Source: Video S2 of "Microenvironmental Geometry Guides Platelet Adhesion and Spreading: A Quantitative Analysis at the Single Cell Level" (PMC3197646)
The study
The authors stamp micrometre-scale patterns of fibrinogen or collagen onto glass coverslips, block the remaining glass with bovine serum albumin (BSA), add platelets isolated from the blood of healthy human adults, and film single platelets to test whether and how the shape of the protein pattern affects their adhesion and spreading.

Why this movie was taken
It looks at platelet behaviour at the interface between stamped protein and blocked glass, in experiments on patterned areas separated by gaps. Green is the stamped fibrinogen (Alexa 488 label). Dark areas are BSA-blocked glass without pattern; the gap here is stated to be wider than 5 µm. Red is CellMask, a constitutive fluorescent membrane dye in the platelets; red over green looks yellow to orange. Live fluorescence imaging (the methods describe confocal microscopy), single panel, no drug treatment mentioned. Elapsed time 15 min 50 s; the frame interval is not given, and no clock or scale bar is visible in the frames supplied.

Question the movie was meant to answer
What does a platelet do at the boundary between fibrinogen and blocked glass, and where, if anywhere, does it spread over time?

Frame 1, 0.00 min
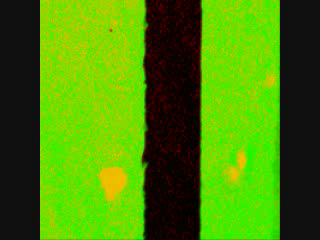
Human platelets are settling on a surface that offers them two choices: stamped fibrinogen, which they can grip, and BSA-blocked glass, which should give their receptors little to bind. From other work, the platelet integrin αIIbβ3 binds immobilised fibrinogen even without an added agonist. Ligand-bound integrins then signal through Src-family kinases and Syk, driving actin assembly into filopodia and lamellipodia, so a platelet a few micrometres wide flattens within minutes. The experiment asks whether this advance depends on finding ligand at each new point of contact. If so, spreading should stop or turn at the boundary; if membrane can push ahead unsupported, or the platelet lays down its own secreted adhesive proteins, it could enter the gap.

At the start, CellMask marks one compact platelet on the fibrinogen, near the gap but not touching it, with a blunt taper at one end that may be early spreading. Across the gap, two smaller, adjacent patches are probably platelets making limited contact, or parts of one cell. The blocked strip holds no recognisable platelet, and at roughly twice the width of the large one it would be hard to bridge. No platelet visibly meets the boundary yet, so the choice remains untested.

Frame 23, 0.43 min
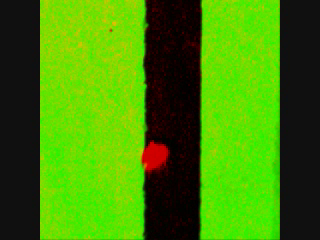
The platelet has drifted to the boundary and now hangs mostly over blocked glass, tethered if at all by a thin margin on the fibrinogen. It was not yet spread: its CellMask-labelled body crossed the edge as a unit within seconds, with little change in size, far too fast for actin-driven spreading or crawling. It was therefore only loosely held or suspended just above the surface, and the taper I read as possible early spreading was more likely its orientation. The patches across the gap also shifted and left the field, moving broadly the same way, which suggests residual flow.

The platelet's drift slows at the edge and nearly stops over the last two frames, just as its trailing side reaches the fibrinogen border. Probably αIIbβ3 has caught ligand there, though a chance pause is possible. Its position over the gap reflects where it landed, so it is not yet evidence that platelets spread onto BSA.

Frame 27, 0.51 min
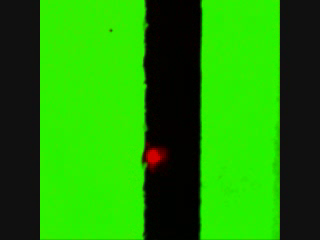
The platelet is holding its place at the fibrinogen border, which strengthens the case that it has been caught there rather than merely pausing. Its apparent shrinkage is not retraction: CellMask background fell across the whole field at the same moment, so a display or detector change has dimmed its margins, while the faint outline still covers roughly the earlier area.

The dimmer signal reveals a thick central body with thinner or out-of-focus membrane around it, consistent with a platelet that has not yet flattened. A faint tip now reaches the fibrinogen edge just beside the body, where none was visible before. It may be an early filopodium finding ligand, but one frame cannot establish that.

The platelet's near side lies in a small dent in the fibrinogen border, so its grip may be confined to the rim. The dent was there before the platelet arrived, so it is a feature of the stamped edge rather than protein pulled away by the cell. Spreading onto either surface is not yet evident.

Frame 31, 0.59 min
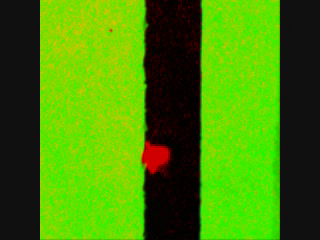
The platelet is still anchored at the fibrinogen border and has not measurably spread in these five seconds. Its apparent growth is a brightness effect, because CellMask background rose across the whole field at the same moment. The thin margins that were dim before are now bright, and they end almost where the faint outline did, including on the side facing the gap.

The brighter signal does show the shape of the contact better. Platelet membrane fills the dent in the fibrinogen border, and the small tip beside the body is still there in the same place against the edge. That persistence makes a real protrusion more likely than noise, probably an early filopodium or a corner of membrane held by αIIbβ3. A blunter taper points along the border over blocked glass, but it was already faintly present, so it isn't new growth. Most of the cell still overhangs BSA, and whether that part touches the glass cannot be told from this view.

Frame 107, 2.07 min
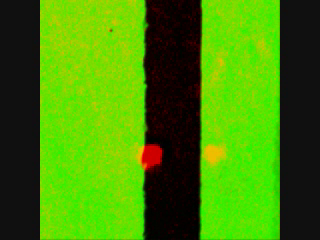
The platelet has made a first advance onto fibrinogen and partly lost it again. A CellMask-positive rim appears beyond the border at about 1.1–1.3 min and widens slowly, reaching its greatest extent near 1.9 min at about twice its area of 1.6 min. By 2.03 min it has drawn back to a narrow rim at unchanged background, so the loss is not dimming. Meanwhile the gap-facing edge retreats in small steps toward the border. This pace fits active protrusion rather than the earlier drift. Probably αIIbβ3 engaging fresh ligand drove actin assembly there, but too few bonds formed to hold the outer membrane; a tilt or slow shift of the whole cell could look similar.

The tip I took for a likely filopodium, and the taper along the border, have gone without becoming stable attachments.

Other platelets appear at different places in successive frames, including one now across the gap, so they seem to be drifting past unattached. The anchored cell holds despite this movement, and nothing has spread onto BSA.

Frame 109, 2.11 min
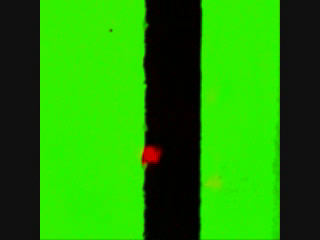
The platelet has not visibly moved or retracted in these two to three seconds; it remains anchored at the fibrinogen border. It looks smaller because CellMask background fell abruptly across the whole field, and its faint gap-facing margin still ends almost where the bright edge did.

The dimmer signal shows how limited the commitment is. Most membrane still sits in a thick body over blocked glass, while only a thin, weak rim lies on fibrinogen. That fits an early, thin lamella, probably held by αIIbβ3, with little of the cell's membrane yet transferred, and it agrees with the retreat of the wider rim a few seconds earlier.

A small hook of labelled fibrinogen at the lower end of the dent remains. It was already there before the platelet reached the border, so it is a stamping feature and gives no evidence that the cell pulls on the protein.

Across the gap, the platelet seen before has left its place, and a fainter patch now lies farther along the border. It may be the same cell drifting or another one, but firm attachment there is unlikely.

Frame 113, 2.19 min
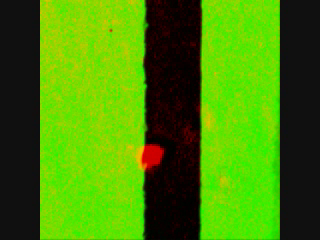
The anchored platelet is holding its foothold on fibrinogen, and its apparent jump in size is not a burst of spreading. CellMask background rises across the whole field in the same step, and the gap-facing edge of the cell lies almost where its faint outline already ended.

The stronger signal again shows membrane on the protein, as a continuous rim along the dent and around the fibrinogen hook, roughly a fifth of the cell's width. Because the rim reappears whenever signal is high, a real thin lamella is more likely than a passing flicker, though out-of-focus membrane overhanging the protein could look similar. Probably αIIbβ3 bonds keep it in place while actin assembles slowly beneath it. Most of the cell still lies over BSA.

Across the gap, the weak patches have changed position within seconds, and a diffuse one now lies over blocked glass. They are probably unattached platelets drifting above the surface, so they are not evidence of adhesion to BSA.

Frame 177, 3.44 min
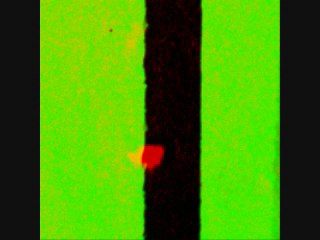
The platelet now spreads actively onto fibrinogen. After the thin rim dwindled until about 2.8 min, the tip of a narrow projection showed on the protein by 2.85 min, first as a spot apart from the body and then joined to it by a visible shaft. The tip kept the same place for about 30 seconds, and by 3.44 min membrane had filled the space behind it into a wedge reaching nearly as far over fibrinogen as the body reaches over BSA. The background is no brighter than before, so this isn't a display effect. The gap-facing edge has barely moved, so the cell is extending rather than drifting or tilting across.

The order suggests that a filopodium-like process touched down and found ligand first, its tip stayed fixed, and a lamella then filled in as far as that tip. Probably αIIbβ3 bonds at the tip signal to Rac and Arp2/3-driven actin assembly, with spare membrane supplied from surface folds and the open canalicular system. The earlier rim did not last as a stable lamella.

Over BSA, faint fringes below the body come and go without gaining ground. Other platelets still drift past, while this one holds.

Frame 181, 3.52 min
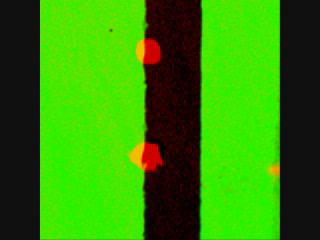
The anchored platelet is consolidating its foothold: the narrow wedge on fibrinogen has filled out into a rounded fan. Its tip has not advanced, but membrane has spread along both flanks, so the contact now follows more of the border. This supports a lamella filling in behind an initial projection, probably through branched actin assembly beside newly engaged αIIbβ3. CellMask background fell over fibrinogen in the same step, so thin membrane there stands out better and some of the filling may be only newly visible.

The upper gap-facing corner has drawn in, although background over the gap is higher, so dimming does not explain it. Membrane may be passing toward the adherent side or being pulled by contraction. The body has also widened along the border over BSA, with a small point low on its gap-facing side. That could be the cell changing shape or turning, and one frame cannot show adhesion there.

A second, smooth and round platelet has arrived farther along the same border, about a third over fibrinogen. It appeared whole within seconds, so it drifted in rather than spread; whether it is caught is still unknown.

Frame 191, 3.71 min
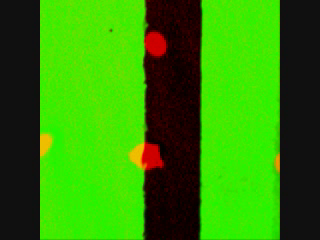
The second platelet was never securely caught: it has slipped from straddling the border to lying entirely over blocked glass, still beside the edge. Its smooth oval body changes tilt within seconds, so it is probably rolling or rocking loosely above the surface. Overlapping fibrinogen in this view is therefore not enough; αIIbβ3 may not have touched it, or formed too few bonds to trigger spreading. Its move onto the BSA side is drift, not a choice of BSA.

The first platelet keeps its fan on fibrinogen without advancing. The fan stayed distinct when CellMask background briefly fell, unlike the earlier weak rim, so more membrane now probably lies there. Its lower margin over BSA has drawn up slightly, while the small gap-facing point has persisted and perhaps lengthened. That makes a real protrusion more likely, but it is narrow, and nothing yet shows that it grips the glass or that a lamella is filling in behind it.

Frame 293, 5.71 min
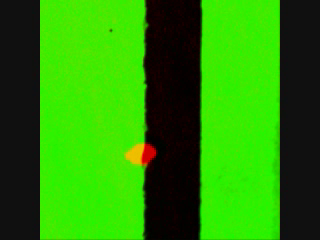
The platelet is moving its mass onto fibrinogen and giving up ground over BSA: its fibrinogen side now reaches about a quarter to a third farther from the border, the gap-facing side has drawn in, and more than half the visible cell lies on protein. Total area has not grown, so this is redistribution more than net spreading. CellMask background also fell, which may exaggerate the retreat but not the gain.

Beforehand, the cell probed with thin filopodia. One extended far over fibrinogen at 4.71 min; the long processes next seen pointed elsewhere, by swinging or replacement, and were gone by 5.71 min. Actin bundles probably drive this search, while αIIbβ3 bonds hold the broader advance and myosin may pull in the unsupported side.

The gap-facing point was lost by 4.05 min, and later short spikes over BSA also vanished, arguing against stable grip there. The second platelet has left, confirming that it was never firmly caught.

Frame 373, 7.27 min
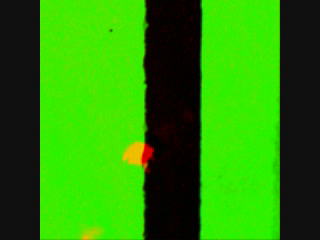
The platelet is widening its hold on fibrinogen through another round of probing and filling. Its leading side first tapered, then sent out a thin filopodium by about 6.3 min. The tip kept nearly the same reach but swung to one side, back again and then to the other by about 7.0 min, so it was pivoting at its base rather than firmly anchored at its tip. By 7.27 min a broad, curved lamella had filled the flank beside it, reaching almost as far as the filopodium had, with a notch still open on the other flank. This repeats the earlier wedge-to-fan sequence. Probably the filopodium's actin bundles test for ligand, and αIIbβ3 engagement then favours Arp2/3-driven branched actin behind it.

The gap-facing side drew in mostly before 6.3 min, ahead of this filling, then roughly held. Retraction and advance are therefore not tightly matched in time, though both shift the cell toward protein. A new short process extends along the border over BSA from 7.02 min; it hugs the fibrinogen edge and no lamella follows it, so it shows no grip on blocked glass.

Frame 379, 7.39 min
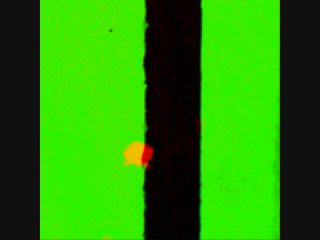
The platelet holds its ground on fibrinogen and reshapes its margin, with no net advance in these seven seconds. The pointed corner of the lamella has rounded off, while a short, thin process now runs out along the lower flank, into the space of the notch seen before. It was faintly visible a few seconds earlier despite weaker CellMask signal, so it is probably a real protrusion: either a new actin-bundled filopodium or the old corner swung to a new angle. It reaches no farther than the lamella did, and whether αIIbβ3 anchors it, or membrane will fill in behind it, remains open. The brief mid-interval shrinkage accompanied lower background and then reversed, so it isn't retraction.

Over BSA, the gap-facing edge stays put. The process along the border has shortened to a faint stub pointing slightly differently, which supports the view that it had no lasting grip. Exploration continues on both sides, but only the fibrinogen side has kept its spread area.

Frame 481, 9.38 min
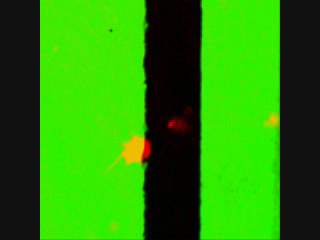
The platelet keeps adding membrane on fibrinogen and drawing in over BSA, and it has made its longest filopodium so far. Its leading side tapered and extended a thin process by about 8.1 min. A second one grew from a corner beside it at about 8.3–8.5 min while the first was still present, then replaced it, so here the change of direction was not a swing. The new filopodium reached its full length by 8.8 min and held it for about 15–20 seconds. Its tip then slid back by about a fifth of its reach by 9.38 min, while keeping nearly the same axis. αIIbβ3 may have gripped at the tip, but only briefly.

Meanwhile the lamella has widened along the border and become many-cornered, so actin is probably driving protrusion at several points on ligand. The gap-facing side changed from angular to a smooth, shallower arc around 8.7 min, as expected of an unsupported edge under membrane tension and perhaps myosin pull.

The process near the border reappeared over BSA, next pointed onto fibrinogen, then vanished, leaving no foothold on either. Other platelets pass without attaching; a faint one over the gap now looks sharper, perhaps settling nearer the glass, but attachment is unproven.

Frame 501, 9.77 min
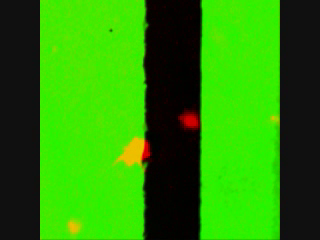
The platelet goes on drawing in its long filopodium while lamella fills its base. The tip moves back toward the cell in steps along nearly the same axis, losing about a sixth of its reach over this interval and then slowing. By 9.77 min the base has broadened into a wedge, and the corners on the upper flank have merged into a straighter edge. A firmly fixed tip should not slide back, so any αIIbβ3 grip there was weak or short-lived. Probably retrograde actin flow and myosin shorten the bundle while branched actin advances along its base, where the integrins have ligand.

The gap-facing side is slightly narrower and more angular, with no gain over BSA. Beside the fibrinogen hook, a new thin process has reached from the body to the border since about 9.6 min and stays there, so it is a real protrusion; no lamella follows it.

The faint platelet I thought might be settling over the gap instead drifted to the far border and nearly disappeared. The brighter one now near that border may be it or a new arrival, and its attachment is untested.

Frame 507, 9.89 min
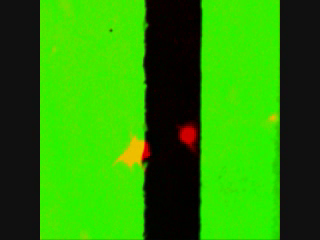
The anchored platelet is reshaping its margin on fibrinogen without advancing. Two thin spikes now rise from its upper corner, a short one points out from the lower flank, and the upper edge between the corner and the old filopodium has become concave. The straighter edge I took for merged corners was therefore not a lasting gain. Probably actin bundles support the points while membrane tension and myosin pull the weakly held stretches inward, so grip appears concentrated at a few sites. The long filopodium has stopped shortening; its tip may have caught αIIbβ3 ligand again, or only paused.

Over BSA, the gap-facing edge holds its position apart from a slight rounding at its upper corner, with no new ground taken.

The platelet near the far border has slid along the gap by almost its own width and slightly away from the fibrinogen, so it was not caught there. It now looks rounder with a small tail, which could be an activated cell's process or simply a new tilt, but not adhesion to blocked glass.

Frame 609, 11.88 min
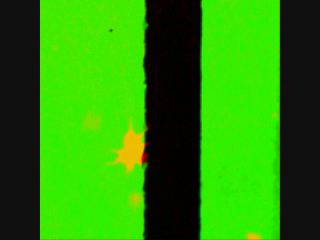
The platelet has now moved almost wholly onto fibrinogen, where its spread area has grown as well as shifted: its total visible area is up by about a third. Its overhang over BSA drew in fastest before about 10.6 min, then shrank more slowly to a remnant in the dent. Probably membrane tension and myosin retrieve this unsupported membrane, while αIIbβ3 adhesions resist the pull elsewhere.

The upper spike has kept nearly the same direction since about 10.1 min, and lamella has filled in around its base, extending the body along the border. This is the best case yet for a filopodium guiding lamellar growth, probably with integrin bonds near its tip, though these are not visible. On the far flank, two filopodia stand out from about 11.0 min, one of them from the corner where the old long filopodium had ended, giving the cell a star shape.

Another process crosses the border from the upper corner, and short spikes point over BSA, but no lamella follows them. The platelet can reach past the ligand, then, without spreading there. The rounded neighbour over the gap has drifted away, confirming it had not adhered.

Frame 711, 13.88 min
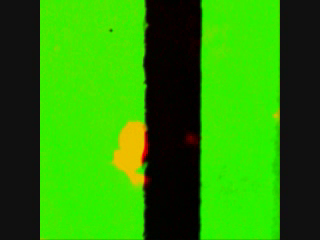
The platelet is turning from a star into a spread sheet, and its membrane fills in along fibrinogen rather than out over blocked glass. Lamella closes the spaces between the filopodia, first at the upper corner by about 12.5 min, then along the far flank, and finally reaches almost to where the old spike tips were. This supports filopodia scouting the area that lamella later occupies, probably through branched actin spreading between αIIbβ3 contacts.

On the gap side, spikes over BSA were gone by 12.55 min. As the cell lengthened along the border, a thin overhang lengthened with it, so my "remnant in the dent" was not the end of the overhang. It stays narrow and parallel to the border, as expected if membrane bulges slightly past its last adhesions.

By 13.88 min a lobe has appeared at the lower tip, bending around bare fibrinogen to the border and slightly past it. It could be a new protrusion or a drifting platelet touching the cell; one frame cannot decide. Platelets over the gap still drift past without attaching.

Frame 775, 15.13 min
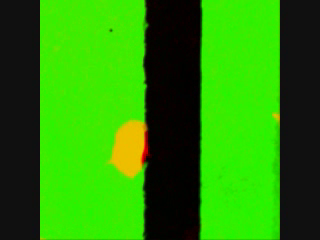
The platelet has closed most of its remaining gaps on fibrinogen and now forms a nearly continuous, rounded sheet against the border. The notch in its far flank persisted until about 14.7 min, then filled within roughly 25 seconds to give a convex edge. The lower spike was absorbed over the same period, as the flanks beside it filled while its tip drew back slightly; one short point remains on the far side. Probably branched actin advances between αIIbβ3 adhesions, so spreading now completes the outline more than it extends its reach.

Over BSA, the overhang stays a narrow strip. A faint spur appears at its lower end, but no lamella follows it.

The lobe I could not classify was gone by 14.09 min, with a faint patch over the gap nearby, so it was most likely a passing platelet. Another platelet drifted over the far fibrinogen and left without attaching, again showing that lying above ligand does not guarantee capture.

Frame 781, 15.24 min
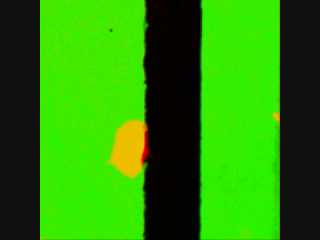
The platelet holds its nearly closed, rounded outline on fibrinogen, with no measurable gain or loss over these seven seconds. The margin looks slightly fuller midway only because CellMask background rises across the whole field, and it returns as the background falls. Protrusion and retraction are therefore probably close to balanced at this timescale, with αIIbβ3 adhesions holding the edge, although so short an interval cannot show that spreading has finished.

The point on the far flank persists without visible filling around it. Over BSA, the overhang remains a narrow strip, and the faint spur at its lower end has stayed in place through the changes in signal. That makes it more likely to be a real short protrusion than noise, but it neither lengthens nor gains a lamella, so it is not evidence of grip on blocked glass.

On the fibrinogen across the gap, a faint, blurred patch appears and shifts within seconds, probably another unattached platelet passing above the surface.

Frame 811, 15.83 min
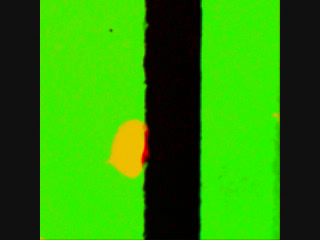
The platelet is finishing its outline on fibrinogen rather than extending its reach. Membrane gradually fills the shallow hollow above the far-flank point, broadening its base while the tip stays put or draws back slightly. The gain is small, and slightly higher CellMask background in the last frame may exaggerate it, but the filling was already under way before that rise. Probably branched actin advances between neighbouring αIIbβ3 contacts, absorbing this last spike as it did the lower one.

Over BSA, the overhang keeps nearly the same narrow width, and the faint spur has blurred into its edge without seeding a lamella.

As the movie ends, almost all the platelet's spread area lies on fibrinogen, although most of the cell began over blocked glass. It repeatedly reached past the border but did not spread there, which supports a need for ligand at each new contact. This is one cell, and the integrins and actin were not imaged, so that mechanism remains an inference.

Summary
Platelets spread by gripping adhesive protein and then pushing actin-driven membrane forward. From other work, αIIbβ3 bound to fibrinogen signals through Src and Syk to support lamellipodia (PMC3445795), and platelets on fibrinogen first extend transient filopodia (PMC7281675); none of these molecules was imaged here. A platelet, probably the one first seen above fibrinogen, drifted to the border and was caught by 0.43 min with most of its body over BSA (still so at 2.11 min). A first rim on fibrinogen peaked near 1.9 min and drew back. A projection tip appeared on the protein by 2.85 min and kept its place while membrane filled in behind it, giving a wedge at 3.44 min and a fan by 3.5 min. By 5.71 min more than half the visible cell lay on protein. Repeated filopodial probing and lamellar filling followed, giving a spiky cell at 9.89 min and a star almost wholly on fibrinogen by 11.88 min. Its gaps then closed, leaving a rounded sheet by 15.13 min that changed little by 15.83 min. Other platelets drifted past, including one over fibrinogen at 3.52 min that was never captured. The dent and hook in the border are already present at 0.00 min, so this platelet did not make them by pulling.

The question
This platelet, held at the boundary, spread onto fibrinogen and withdrew from blocked glass. Its overhang was most of the cell at 2.11 min, shrank through 5.71 and 9.89 min to a remnant near 11.6 min, then lengthened along the border as the cell did; at 15.83 min it was a narrow strip holding about 8% of the visible area. Short processes reached over BSA but none seeded a lamella. By the end, the cell stretched along the border for about the gap's width, so lack of membrane does not readily explain why it stayed out. A companion movie on a protein stripe (Video S3) agrees: a platelet there reaches filopodia past the stripe edge, yet its lamella fills in on the stripe. In other work, platelets on fully fibrinogen-coated surfaces with holes can also avoid the holes or retract from them (PMC4776100), so loss of physical support is a related cue. The movie answers clearly for this cell, but only partly in general: it shows one platelet, CellMask cannot show which membrane touches glass, and the need for integrin–ligand bonds is inferred.

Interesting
1. The platelet relocated before it expanded. Visible area stayed nearly flat until about 10.2 min, while membrane moved onto fibrinogen, then roughly tripled by the end. Spreading may need enough ligand-bound integrin to pass a threshold. Confidence is moderate, because brightness varied early and projected area does not show thickness. Test: vary fibrinogen density and measure area at fixed exposure, with a calcium reporter.

2. Filopodia often preceded lamella, but their tips differed. The tip at 2.85 min stayed in place until membrane filled in behind it; the longest filopodium, at 8.8 min, slid back after 15–20 seconds at full length. They may scout for ligand, or may simply mark generally active edges. The order is fairly sure; guidance is uncertain. Test: image actin and contact by TIRF, inhibit Arp2/3 or formins, and compare filopodium lifetimes on fibrinogen and BSA.

3. A thin overhang persisted along the border and across the dent. Membrane tension or a contractile actin cable may span the last adhesions without touching BSA. The strip is clear; its mechanics are a guess. Test: interference reflection for contact, with blebbistatin and myosin or actin imaging.

